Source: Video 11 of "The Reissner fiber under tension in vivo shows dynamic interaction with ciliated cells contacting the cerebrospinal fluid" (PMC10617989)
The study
The authors image the Reissner fiber, an acellular thread lying in the cerebrospinal fluid of the spinal cord's central canal, in living 3-day-old zebrafish larvae. They cut it with a pulsed laser and study its mechanics and its relation to the ciliated cells lining the canal.

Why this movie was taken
It belongs to the experiments filming cilia before and after focal UV-laser ablation of the fiber. The larva is paralyzed and carries Tg(sspo:sspo-GFP;β-actin:Arl13b-GFP), so the fiber and many cilia are both labeled with GFP, shown here in one grey channel with signal dark. Single sagittal view, spinning disk confocal; rostral left, dorsal top. Scale bar 5 µm. The caption gives 40 Hz for 25 s, but the printed clock runs from 00:00:00 to 00:00:37. The caption says "after" ablation, while the methods say the laser was triggered mid-acquisition, so it is unsure whether the cut itself is included.

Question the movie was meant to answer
Does cutting the fiber affect the orientation or beating of the cilia in the canal?

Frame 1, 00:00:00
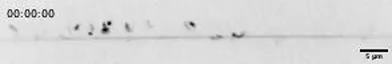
The Reissner fiber runs along the central canal as a thin, straight thread of aggregated SCO-spondin, made visible by sspo-GFP. Other work shows that the subcommissural organ and floor plate secrete this glycoprotein, and that the fiber is under tension. The canal is lined by ependymal radial glia, many with motile cilia that move cerebrospinal fluid, and by CSF-contacting neurons, whose sensing of spinal curvature depends on the fiber. Arl13b-GFP marks ciliary membranes; here it probably accounts for the short, tilted or compact signals about 1-3 µm dorsal to the fiber, some of them cilia seen partly end-on or cut by the optical plane. Two curved signals lie against the fiber itself, so cilia may touch it, although overlap within the optical section or SCO-spondin material on the fiber would look similar.

The cut probes this relationship: if the taut fiber pulls on cilia or steadies them, releasing it should change their tilt or beating. At this moment the fiber is straight, with no recoiled end or clear gap, as expected of a thread still under tension. It is fainter rostrally, probably from focus. This suggests the cut has not yet happened, but an ablation outside the field cannot be excluded. Beating cannot be judged from one frame.

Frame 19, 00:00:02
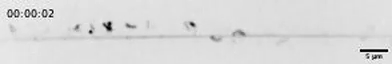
Motile cilia are beating along the canal while the Reissner fiber stays straight and continuous, which suggests that its tension is intact and no cut has been made within view. Several Arl13b-GFP cilia switch between tilted, flattened and curved shapes without travelling along the canal, as expected of cilia anchored at their base and bent by dynein-driven sliding of axonemal microtubules. Neighbours show no obvious common phase. A faint upright rod barely changes, so it may be an immotile cilium or not a cilium. The compact spot rostral to the densest cluster wanders a little under 1 µm rostrally and back, touching no fixed point, so it may be a vesicle or a particle of SCO-spondin rather than an anchored cilium.

The two curved signals at the fiber also change shape, the caudal one from a cup to an arch, so they are more likely beating cilia than SCO-spondin stuck to the fiber. The fiber does not visibly bend with them: contact may be weak or absent, or tension may resist their small forces. Cilia here can beat at about 38 Hz in younger embryos (PMC6989091), so these shapes do not give a reliable frequency.

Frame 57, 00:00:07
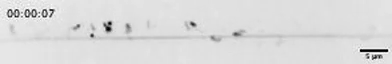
Motile cilia keep beating beside a fiber that stays straight, continuous and level, so nothing yet indicates loss of tension. The two cilia at the fiber behave differently. The caudal one keeps changing curvature above the thread. The rostral one, which changed quickly at first, now lies along the fiber as a shallow spindle and from about 5 s holds a cup just beneath it, changing slowly. Contact with the taut fiber could restrain it, but a beat close to a multiple of the frame rate would also look slow. The cilium just caudal to the dense cluster goes between nearly flat and upright. The faint upright rod holds its posture.

The dense cluster now resolves into a stationary round spot and an elongated structure whose narrow dorsal end stays put while its bulky ventral end swings rostrally, then back caudally. That suggests a cilium rooted dorsally with its free end pointing toward the fiber.

The compact spot shifts about 0.7 µm caudally and back and ends roughly half its original distance from the fiber. Briefly it adjoins the end of a faint cilium, so it may be a tethered vesicle or SCO-spondin particle. Its confined excursions argue against simple drift along the canal; contact with the fiber is not resolved.

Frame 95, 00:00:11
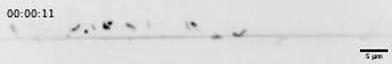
Motile cilia keep beating beside a fiber that remains straight, continuous and about equally strong, so there is still no sign of a cut in view. The rostral cilium at the fiber again changes slowly, alternating between a spindle along the thread and a cup just beneath it, its free end staying within about half a micrometre of the fiber's level. That fits a sweep limited by the thread, although slow sampling of a fast beat cannot be excluded.

The compact spot first comes within about 0.3 µm of the fiber, close enough to appear touching, then from about 9-10 s moves nearly 1 µm rostrally and as far dorsally, briefly meeting the end of the most rostral beating cilium. It now lies clear of both the fiber and the faint cilium. This rules against a swollen tip of that faint cilium and favors a vesicle or SCO-spondin particle pushed by nearby beating or cerebrospinal fluid flow. Brief binding to the fiber is possible, and a loose tether cannot be excluded.

In the dense cluster, the rooted cilium swings rostrally and back, then its free end bends caudally and up beside the stationary spot, away from the fiber. The caudal cilium at the fiber goes from arch to cup without visibly deflecting it, so any force it transmits is small.

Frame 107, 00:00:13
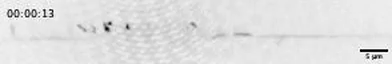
The UV laser now appears to be firing on the fiber, so this movie probably includes the ablation itself. A ripple of interference about 20 µm wide covers the canal between the dense cluster and the two cilia at the fiber. The fiber's signal is lost there, but the ripple could hide an intact thread, so a cut is not yet proven. On both sides the visible fiber stays straight and near its old level, with no recoiling end resolved.

Until the pulse, cilia beat as before: the most rostral member of the main group keeps reversing its tilt, the rooted cilium still swings, and the rostral cilium at the fiber still changes slowly from spindle to cup and back. At the pulse, the two cilia at the fiber lose much of their curvature, the caudal one flattening along the fiber and extending slightly caudally. The retracting fiber may be dragging it, but one frame cannot exclude a beat phase.

The compact spot moves about 1 µm caudally and dims, reaching the free end of the faint cilium about half a second before the pulse. It is still there just before the laser fires, so the cut did not bring it there; it may be caught on the cilium's tip or simply passing behind it.

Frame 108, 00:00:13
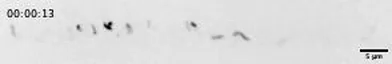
The Reissner fiber has been cut and has left the imaged plane on both sides of the laser site by the next frame, so this movie does include the ablation. Arl13b-GFP cilia stay visible in the same channel, which argues against general bleaching. Rapid retraction of a tense thread is the likeliest cause; in another ablation movie of this study the two cut ends can be followed sliding apart within the plane over a few frames. If so here, the caudal piece has withdrawn at least about 40 µm and the rostral piece nearly 30 µm, although slack fiber could also have left focus.

The cilia remain at their sites along the canal, so the departing fiber did not carry them away. The two at the fiber persist without it, confirming that they are not SCO-spondin deposits. The caudal one bends into a wave, its free caudal end dipping about 0.6 µm below the fiber's former level, where the thread had lain. This weakens my idea that the fiber was dragging it, because its base is not displaced. The compact spot is still at the tip of the faint cilium, so it did not leave with the fiber. Other cilia have changed tilt, but lasting reorientation cannot yet be told from beat phase.

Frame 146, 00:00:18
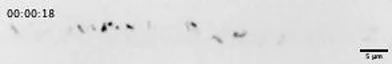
The two cilia that lay at the fiber change their beating as soon as it is gone, while motile cilia farther from it carry on much as before. The rostral one, slow for some ten seconds beforehand, now passes through a cycle about every three frames, and its free caudal end sweeps up to about 0.7 µm dorsal to the fiber's former level; its free-end excursion roughly doubles, from about 0.5 to 1.1 µm. The caudal one first swings its free end below that level, then after about three seconds tips it dorsally. Both still bend from fixed rostral ends, as expected of anchored, dynein-driven cilia released from a physical restraint. Pulse heating or a jolt of fluid could contribute: the cilium just caudal to the dense cluster, away from the fiber but near the cut, also alters its rhythm, recovering in about three seconds. True frequencies remain unknown because the sampling may be too slow.

The rooted cilium and the most rostral member keep their earlier sweeps, and the fiber does not return. The compact particle leaves the tip of the faint cilium, passes under the rooted cilium, dips about 0.7 µm ventral to the fiber's former level, then rises past the rooted cilium's free end, ending almost 4 µm caudal. Its continuous path makes it the earlier spot, not a fragment of the cut fiber, carried by ciliary pushing or local cerebrospinal fluid flow.

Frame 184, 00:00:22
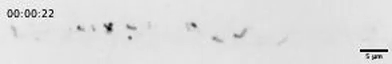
Motile cilia are still beating about nine seconds after the cut, with wide strokes from fixed bases, and the fiber has not returned to the imaged plane. The cilium just caudal to the dense cluster, back in its earlier rhythm, keeps its dorsal end in place while its shaft goes from upright to hooked rostrally, then lies flattened caudally, as expected of dynein-driven bending without the fiber. The rooted cilium keeps its dorsal attachment, its free end moving between ventrocaudal and more rostral positions.

The altered beating of the two cilia formerly at the fiber persists. The rostral one still cycles every few frames, its free end now often tipped dorsally across the level the fiber occupied. The caudal one cycles through cups and tilts with its free end mostly dorsal, its mean tilt about 15-20° from that before the cut. This suggests that the fiber had limited their sweep, although a spontaneous switch of beat pattern is possible. The stationary spot and faint upright rod remain unmoved.

The compact particle sinks, dims, then moves caudally and dorsally until it overlaps the free end of the cilium caudal to the cluster for nearly a second. It emerges on that cilium's caudal side, about 3 µm from where it began, then shifts almost 1 µm back rostrally. Close passage or contact with the beating tip may have carried it across; that reversal fits stirring by nearby cilia better than steady one-way flow.

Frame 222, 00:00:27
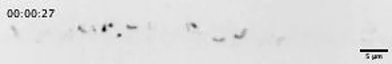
Motile cilia keep beating about 14 seconds after the cut, and the fiber has not returned. The caudal cilium formerly beside it passes again through cup and tilted shapes, with its free end kept mostly dorsal, so the tilt that followed the cut has lasted. The rostral one switches at about 24 s to a repeating sequence of compact form, arch and tilt with its free end ventral, no longer rising dorsally across the fiber's former level. Its cycle remains far quicker than just before the cut, so the change of rhythm outlasts this change of direction. Cups and arches also occurred before ablation; it is their order and range that differ. The rooted cilium swings between ventrocaudal and more rostral positions. Its caudal neighbour alternates regularly between flattened and upright.

The compact particle traces most of a loop: caudally and dorsally past that neighbour's free end, then ventrally, and back rostrally and dorsally toward the rooted cilium. The circuit spans roughly 3.5 µm and takes about five seconds, far slower than a single ciliary stroke would be. This supports a local eddy driven by many strokes; a tether or brief ciliary contact could contribute. Continued stirring would mean that cilia can still move fluid without the fiber here, though one particle cannot establish overall flow.

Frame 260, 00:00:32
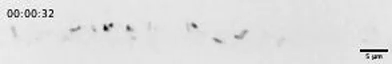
Motile cilia still beat about 19 seconds after the cut, and the fiber remains out of the imaged plane. The rooted cilium swings from ventrocaudal to rostral from its fixed dorsal end, its free end sometimes broadening, probably because fast motion blurs several positions. The most rostral cilium of the main group reverses its tilt, stands upright, then flattens. The rostral cilium formerly at the fiber keeps repeating its compact form, arch and tilt with the free caudal end ventral, while the caudal one keeps its free end mostly dorsal. The two therefore hold opposite average tilts, so losing the fiber has not turned them in a common direction.

The compact particle lingers for about three seconds within a few tenths of a micrometre, close to the rooted cilium's free end. It then moves about 2.5 µm caudally in roughly a second, beneath the neighbouring cilium, fading as it probably leaves focus. This pause weakens my steady eddy idea: a slow-flow pocket between cilia or a transient tether would explain it better, though neither is shown.

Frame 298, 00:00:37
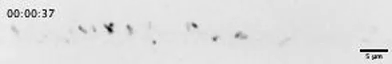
Motile cilia are still beating about 24 seconds after the cut, and the fiber has not returned, so losing it does not stop beating. The rooted cilium swings from ventral to ventrocaudal, then rostral and back, from its fixed dorsal end, and the most rostral member of the main group again reverses its tilt; both sweep much as they did before the cut. The two cilia formerly at the fiber differ from their earlier selves: the rostral one repeats its quick compact, arched and tilted sequence, and the caudal one keeps its free end mostly dorsal. That selectivity favors loss of contact with the fiber over a general effect of the laser on the canal. Real beat frequencies are still unknown, because these strokes are probably undersampled.

The compact particle returns to focus, sinks slightly and slows for about a second below the neighbouring cilium, then moves about 3 µm caudally in two seconds, passing beneath the motionless upright rod. Leaving the cilia's reach weakens a lasting tether there. In zebrafish embryos, cerebrospinal fluid flows caudally in the ventral canal (PMC6989091); this drift fits, but one particle cannot establish that flow.

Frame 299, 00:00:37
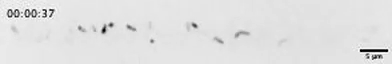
Motile cilia are still beating in the last frame and the fiber has not returned, so at this site neither the beat nor the ciliary anchorage needs the intact thread over this period. Within one clock second the rooted cilium swings its free end about 1 µm rostrally, from ventrocaudal to slightly rostral of its base, while its narrow dorsal end and the adjacent stationary spot stay put, as expected of axonemal bending about a fixed basal body. Its caudal neighbour goes from steep to flatter. The rostral cilium formerly at the fiber extends from a compact form into a tilt with its caudal end ventral, one step of the quick sequence it has repeated since about 24 s, and the caudal one opens into an arch. Neither step alone shows reorientation; the lasting change lies in how quickly the rostral cilium changes shape and in the average tilt of the caudal one.

The compact particle steps about 0.4 µm back rostrally and slightly dorsally, so its caudal drift was not steady. Local ciliary stirring, diffusion or a loose tether could explain this.

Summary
The Reissner fiber, a taut thread of SCO-spondin, spans the central canal alongside cilia that stay anchored at their bases, many of them motile. Until 00:00:13 the fiber is straight and continuous while Arl13b-GFP cilia bend beside it, two of them at its surface, without visibly deflecting it. At 00:00:13 the laser fires, and by the next frame the fiber has left the imaged plane on both sides of the cut. Rapid retraction of a thread under tension is the likeliest cause, because the ciliary GFP survives.

The cilia are not carried away, and motile cilia keep bending until 00:00:37, so beating does not require the local fiber. But the two cilia at the fiber change how they move from the moment it goes, while those farther away mostly do not. A few structures, including an upright rod, stay still throughout. A compact particle wanders near the cilia before and after the cut, then drifts caudally, probably carried by cerebrospinal fluid. The clock advances one second every eight frames; if every frame was taken at the stated 40 Hz it runs five times slow, so times and speeds are approximate.

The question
This movie gives a partial answer. Beating and anchorage clearly persist after the cut, and there is no common reorientation of the cilia. Locally, however, the cut is followed at once by altered beating. The rostral cilium at the fiber changes slowly from about 00:00:03 until the cut; afterwards it cycles about every three frames to the end, and its free end sweeps about 1.1 µm instead of 0.5 µm until about 00:00:24. The caudal one first dips its free end across the fiber's former level, then from about 00:00:17 holds it more dorsal, its mean tilt shifted by roughly 15°. The rooted cilium and the most rostral one of the main group keep their sweeps and apparent rhythms; a cilium near the cut changes rhythm for about three seconds and recovers. Loss of contact with the fiber explains this best. Spontaneous switching or a laser effect cannot be excluded in one larva, and undersampling hides true frequencies.

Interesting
1. Only the two cilia touching the fiber change lastingly, so the taut thread may restrain their stroke. The change is clear and immediate, its cause moderately likely. Film faster than 100 Hz, comparing touching and distant cilia before and after ablation, with sham cuts beside the fiber.

2. Beating cilia lie next to a rod and a round spot that hardly move. They could be immotile cilia, perhaps of CSF-contacting neurons, or a cilium seen end-on. Stillness is fairly certain, identity is not. Label ependymal and neuronal cells separately and image in three dimensions.

3. A compact particle present before the cut meets several ciliary tips, loops and pauses, then ends about 6 µm caudal to its 00:00:18 position. Local ciliary stirring feeding into caudal flow could explain this, as could transient adhesion to tips. The path is reasonably clear, its cause is not. Track injected beads before and after ablation, and in larvae with immotile cilia.

